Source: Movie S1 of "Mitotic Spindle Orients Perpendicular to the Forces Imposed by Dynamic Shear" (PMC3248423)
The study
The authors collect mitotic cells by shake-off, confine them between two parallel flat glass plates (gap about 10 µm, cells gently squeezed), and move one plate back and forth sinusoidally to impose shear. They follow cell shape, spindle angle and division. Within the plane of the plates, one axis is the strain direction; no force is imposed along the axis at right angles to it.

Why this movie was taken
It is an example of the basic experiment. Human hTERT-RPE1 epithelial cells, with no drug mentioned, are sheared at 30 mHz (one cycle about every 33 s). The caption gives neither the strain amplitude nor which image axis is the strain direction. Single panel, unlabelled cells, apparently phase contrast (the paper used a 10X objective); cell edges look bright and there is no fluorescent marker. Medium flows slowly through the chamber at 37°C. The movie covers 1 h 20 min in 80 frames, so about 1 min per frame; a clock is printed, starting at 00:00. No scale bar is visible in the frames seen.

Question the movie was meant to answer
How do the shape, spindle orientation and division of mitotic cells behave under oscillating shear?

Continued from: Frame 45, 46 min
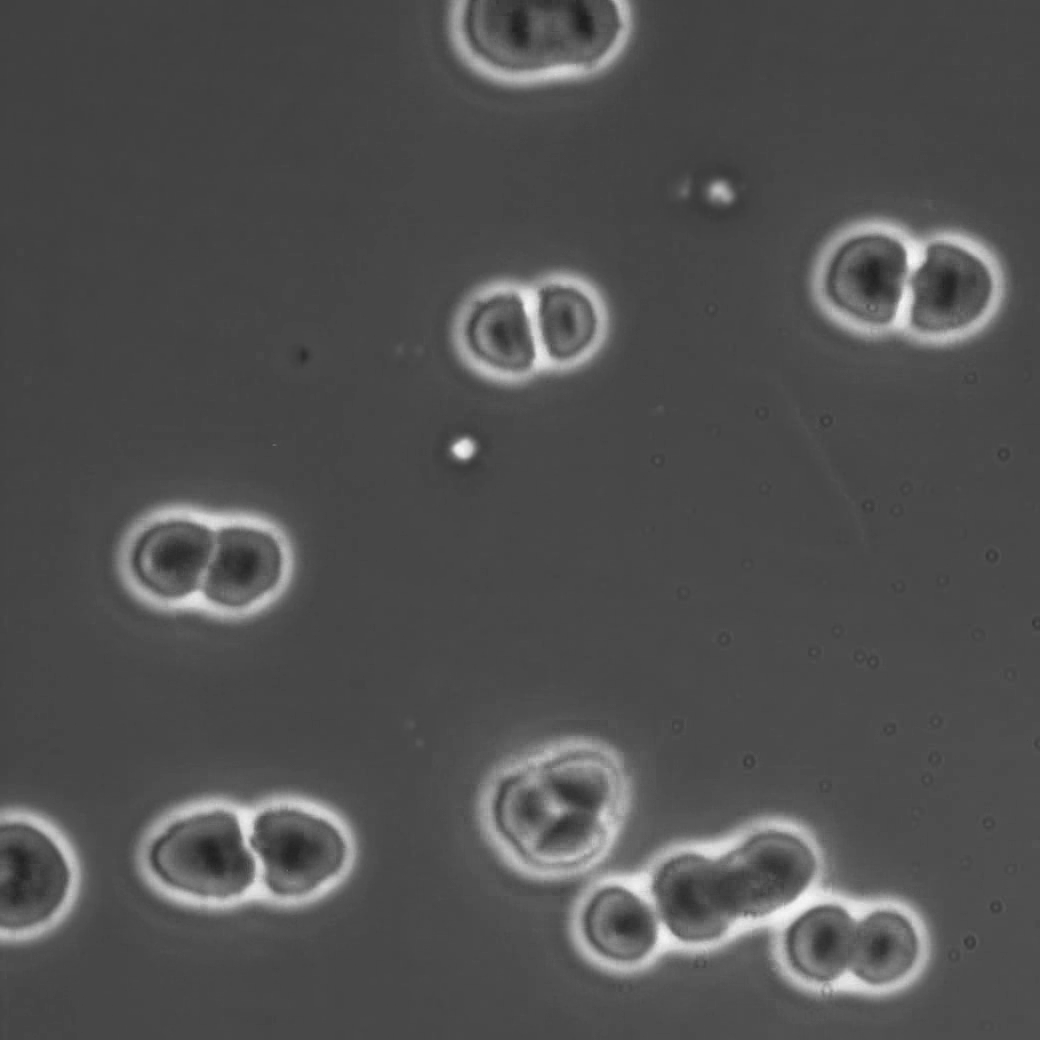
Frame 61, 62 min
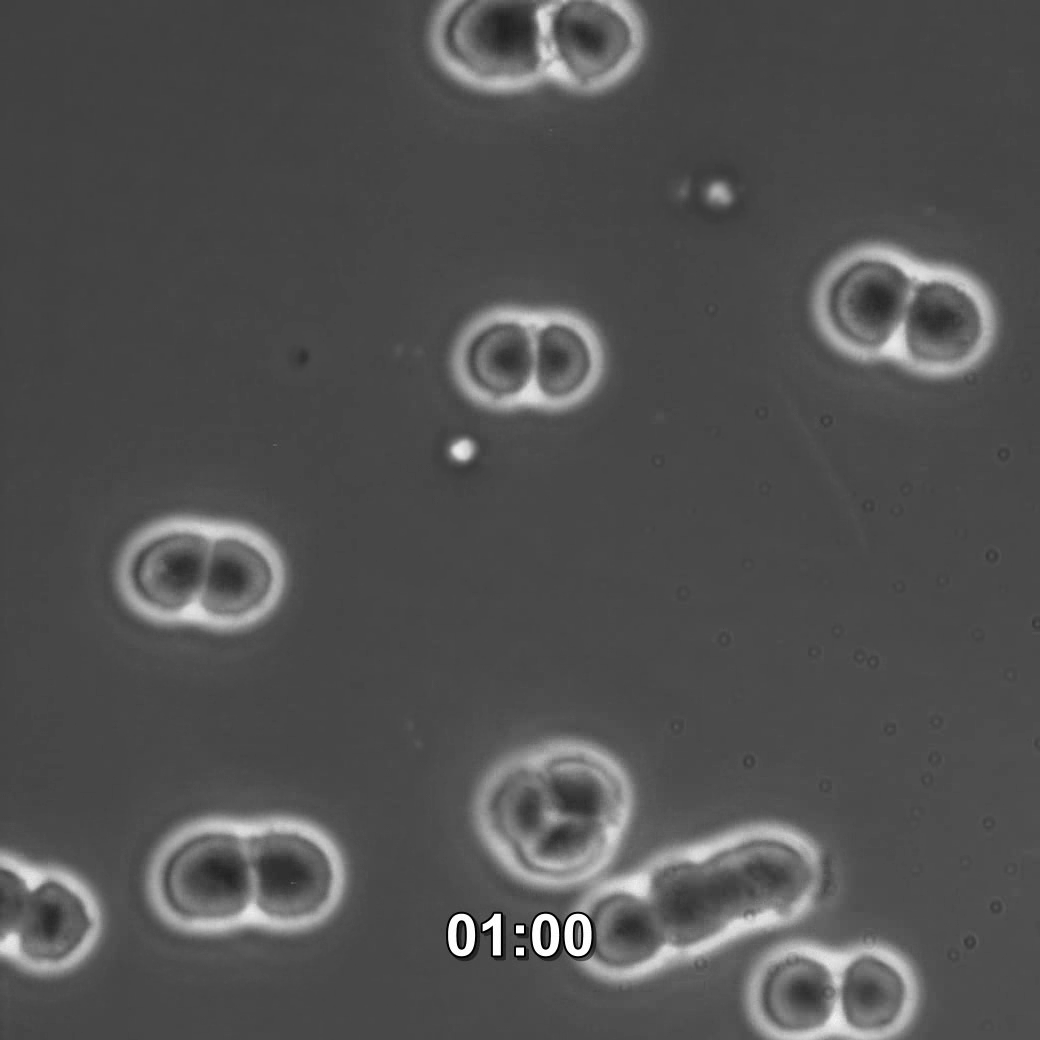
The last two undivided isolated cells, at the top and left edges, have now divided, both roughly across the probable strain axis. The visible part of the left-edge cell has one off-centre chromosome band beside a clearer midzone at 57 min, so separation has probably begun with the other mass out of view; the cell indents by about 59 and is deeply cleft by 61-62. The top cell is slower: its masses had parted by about 42 min, yet only a shallow indentation shows at 52 and a deep cleft at about 56, compared with roughly 5 min in most others. Cytokinesis under shear is therefore usually quick but not uniform, and whether shear, squeezing or this cell's size slowed its ring is unknown. These divisions strengthen the shared orientation, though shear's role still needs unsheared controls.

In older pairs, clefts narrow and contacts flatten, probably as daughters re-adhere after ring constriction. The lower-left pair peaks in length at about 49 min, then shortens and rounds, so its stretching belonged to late cytokinesis and was not lasting spreading.

The clusters behave differently: the compact one elongates strongly at one phase of the shear and recovers at others. In the chain, the left cell's inner daughter and the two small cells form one elongated assembly, whose edge becomes ragged. Both probably now grip the plates, transmitting more shear, while isolated daughters remain compact. The upper-right pair tilts further, from about 6° to 15°, so daughter alignment can drift after division.

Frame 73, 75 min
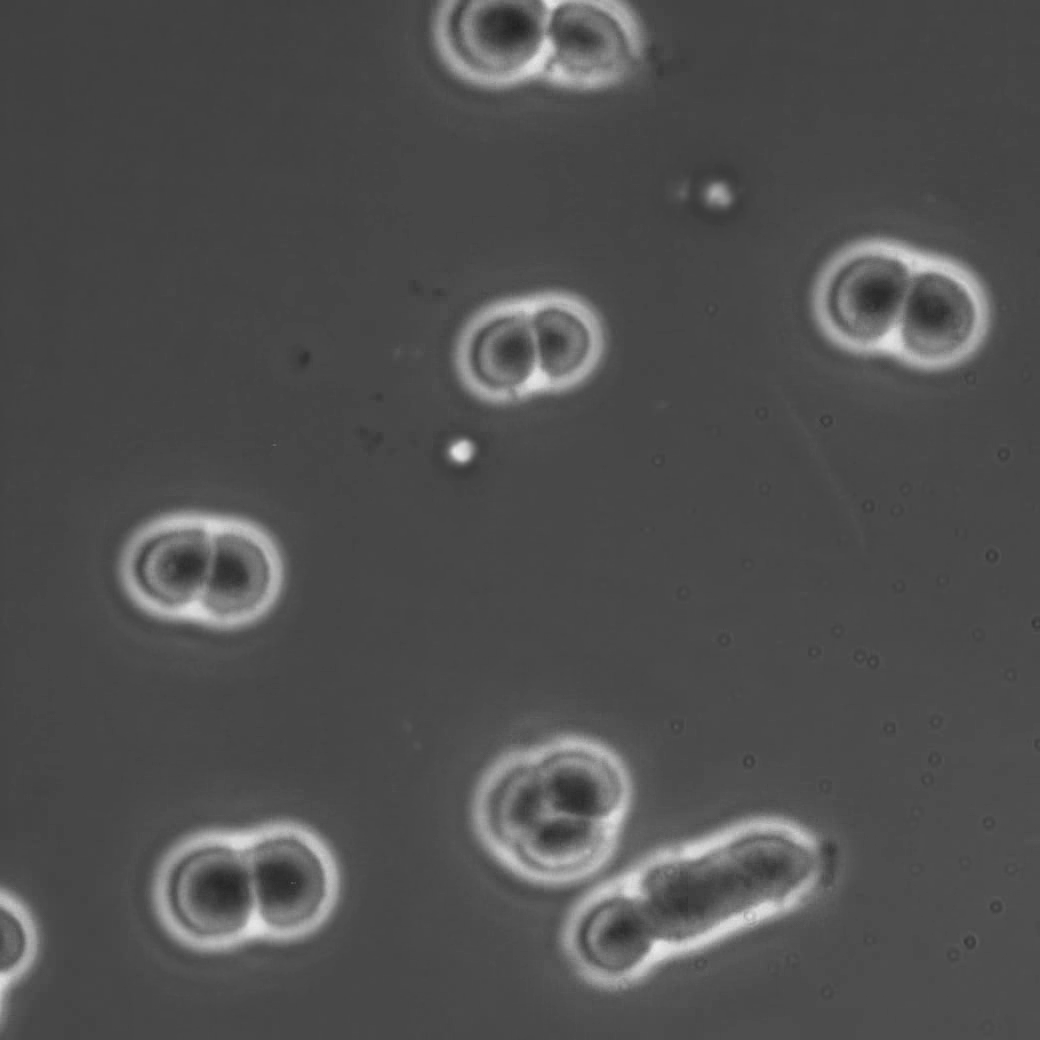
The daughters are now largely holding their shape after division: no new furrow forms, and every isolated pair in view stays as two separate cells pressed along a shared contact. Their alignment is still drifting, however. The left-edge pair swings to a steep diagonal before mostly leaving view, while the central and lower-left pairs tilt slightly. Shear or flow probably turns these weakly anchored pairs, so late pair angles are poor records of the division axis.

The right daughter of the lower-left pair is probably starting to grip a plate: it grows a pointed corner at 67 min and again, sharper, at 73, at the same spot and at the same extreme of the sampled motion, then is round again by 75. A small lasting attachment loaded at one phase of the shear would explain this recurrence. A dark, mottled body, probably a dead cell or debris carried by flow, touches the daughter only at 74, so it did not start the distortion. The top pair's right daughter also becomes ragged after this body's contact, then partly recovers.

The compact cluster still stretches and recovers at that same phase, while its elongated neighbour stays intermittently ragged, supporting stronger gripping there.

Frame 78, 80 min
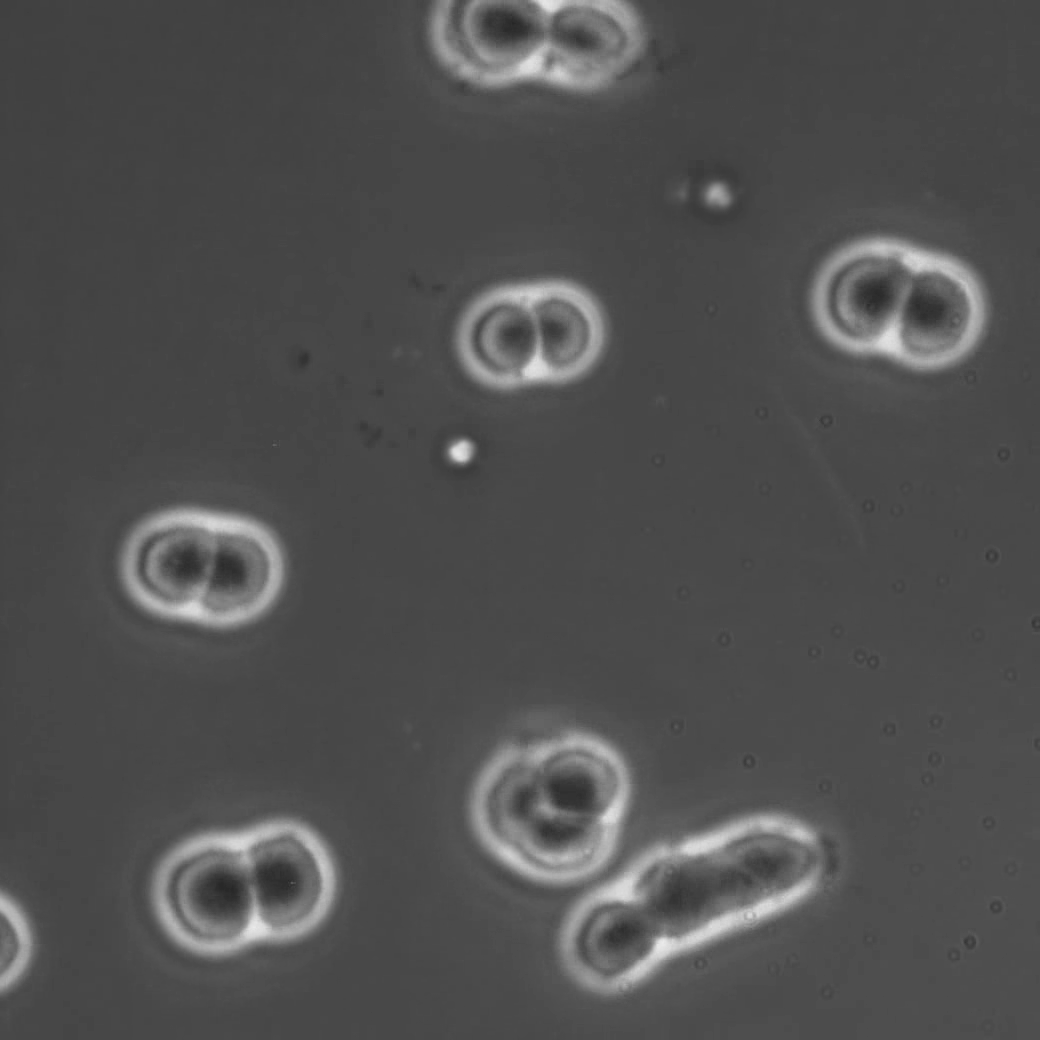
The daughters are probably starting to re-adhere to the plates, the normal step as an epithelial cell leaves mitosis. The pointed corner on the lower-left pair's right daughter returns at the same spot at 79 min, for the third time and again at the shear phase that stretches the compact cluster, and is nearly gone by 80. The passing dark body is nowhere near, so contact with it is not needed, which strengthens the case for a local adhesion pulled by the plate. At that same phase, the top pair's right daughter blurs into a point and the upper-right pair becomes angular beside its cleft, so gripping is no longer limited to the clusters.

The central pair shows no corner and keeps a tilt of about 10° (13° at 79 min, 9° at 80), within its usual change from phase to phase. It travels about a third to a half farther along the strain axis than the other isolated pairs, although they all moved about equally when they were round. It may therefore be coupled more to the moving plate and the others more to the fixed one.

No new furrow forms and no pair separates. Across the movie, cells divided under shear, mostly across the probable strain axis; unsheared controls are still needed.

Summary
RPE1 mitotic cells hold a rounded shape with a tensed cortex while the spindle aligns and separates chromosomes and sets where the cleavage ring forms. From 0–6 min, the plates move these round cells together without visible lasting stretch. The kymograph's regular wave, about 6 min per cycle, is almost certainly the 33-s shear sampled about once a minute, so neighbouring frames show different phases from successive cycles. The clock is a half-hour marker held for eight frames, so it does not time single frames. By 20 min several cells carry probable metaphase plates, and some have widened across the probable strain axis. One plate turns steadily from about 20° to 57° from the across-strain line between 9 and 23 min, before its anaphase. Eight cells divide between about 23 and 62 min, the first three by 30. In the upper-right cell, both edges oscillate together at nearly constant spacing until its cleft appears around 36–40 min, so division proceeds during continuing shear. Later, daughters press together, and at 67, 73 and 79 min one shows a recurring corner that suggests re-adhesion to a plate.

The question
The movie answers this partly. Under shear, isolated cells stay nearly round, then some widen modestly across the probable strain axis (0 versus 20 min). Most cells furrow deeply within about 5 min of chromosome separation, but the top-edge cell takes nearly 15. All eight divisions lie mostly across that axis, the six measurable ones within about 27° and five of these within about 15°, an agreement unlikely if axes were random. The oblique cell's turning plate indicates spindle rotation in metaphase, although the poles are invisible, and another cell's plate rocks reversibly with the shear, so only lasting turns count. The companion Movie S2 supplies a differently oriented test. There the cells first oscillate horizontally and lie elongated vertically. When the motion switches by 90°, they round, re-elongate horizontally and their plates turn by about 55–70° within roughly 15 min, so orientation follows the strain direction. This also supports reading the displacement axis here as the strain axis. A review reports the same perpendicular orientation in sheared RPE1 cells (PMC4169662). Neither movie has unsheared cells, some cells here touch neighbours or are cropped, and whether shear acts on the spindle directly or through cell shape stays open.

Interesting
First, shape and spindle need not move together: the largest cell widens mainly across strain by 20 min, whereas the upper-right and oblique cells enlarge similarly in both directions, and the oblique cell's spindle turns while its outline stays almost round. A cortical cue beyond overall shape may guide it, although squeezing or swelling could hide a small elongation. Confidence is moderate; test with myosin, spindle-pole and cell-height imaging at several gaps.

Second, the two small touching cells share a smooth outline by 20 min, and from about 41 min the inner daughter of their divided neighbour joins that outline, making one elongated assembly. They may be re-adhering daughters, or some may have merged. Confidence is low; a membrane label and nuclear counts would distinguish these.

Third, a corner recurs at one spot on a daughter at 67, 73 and 79 min, always at the same extreme of the sampled motion, while other pairs still turn or drift and the central pair travels farther than its neighbours. A small adhesion may form before firm spreading, and different pairs may couple to different plates. Confidence is moderate; image paxillin at both plates, strobing at a fixed shear phase, and compare adhesive with passivated glass.

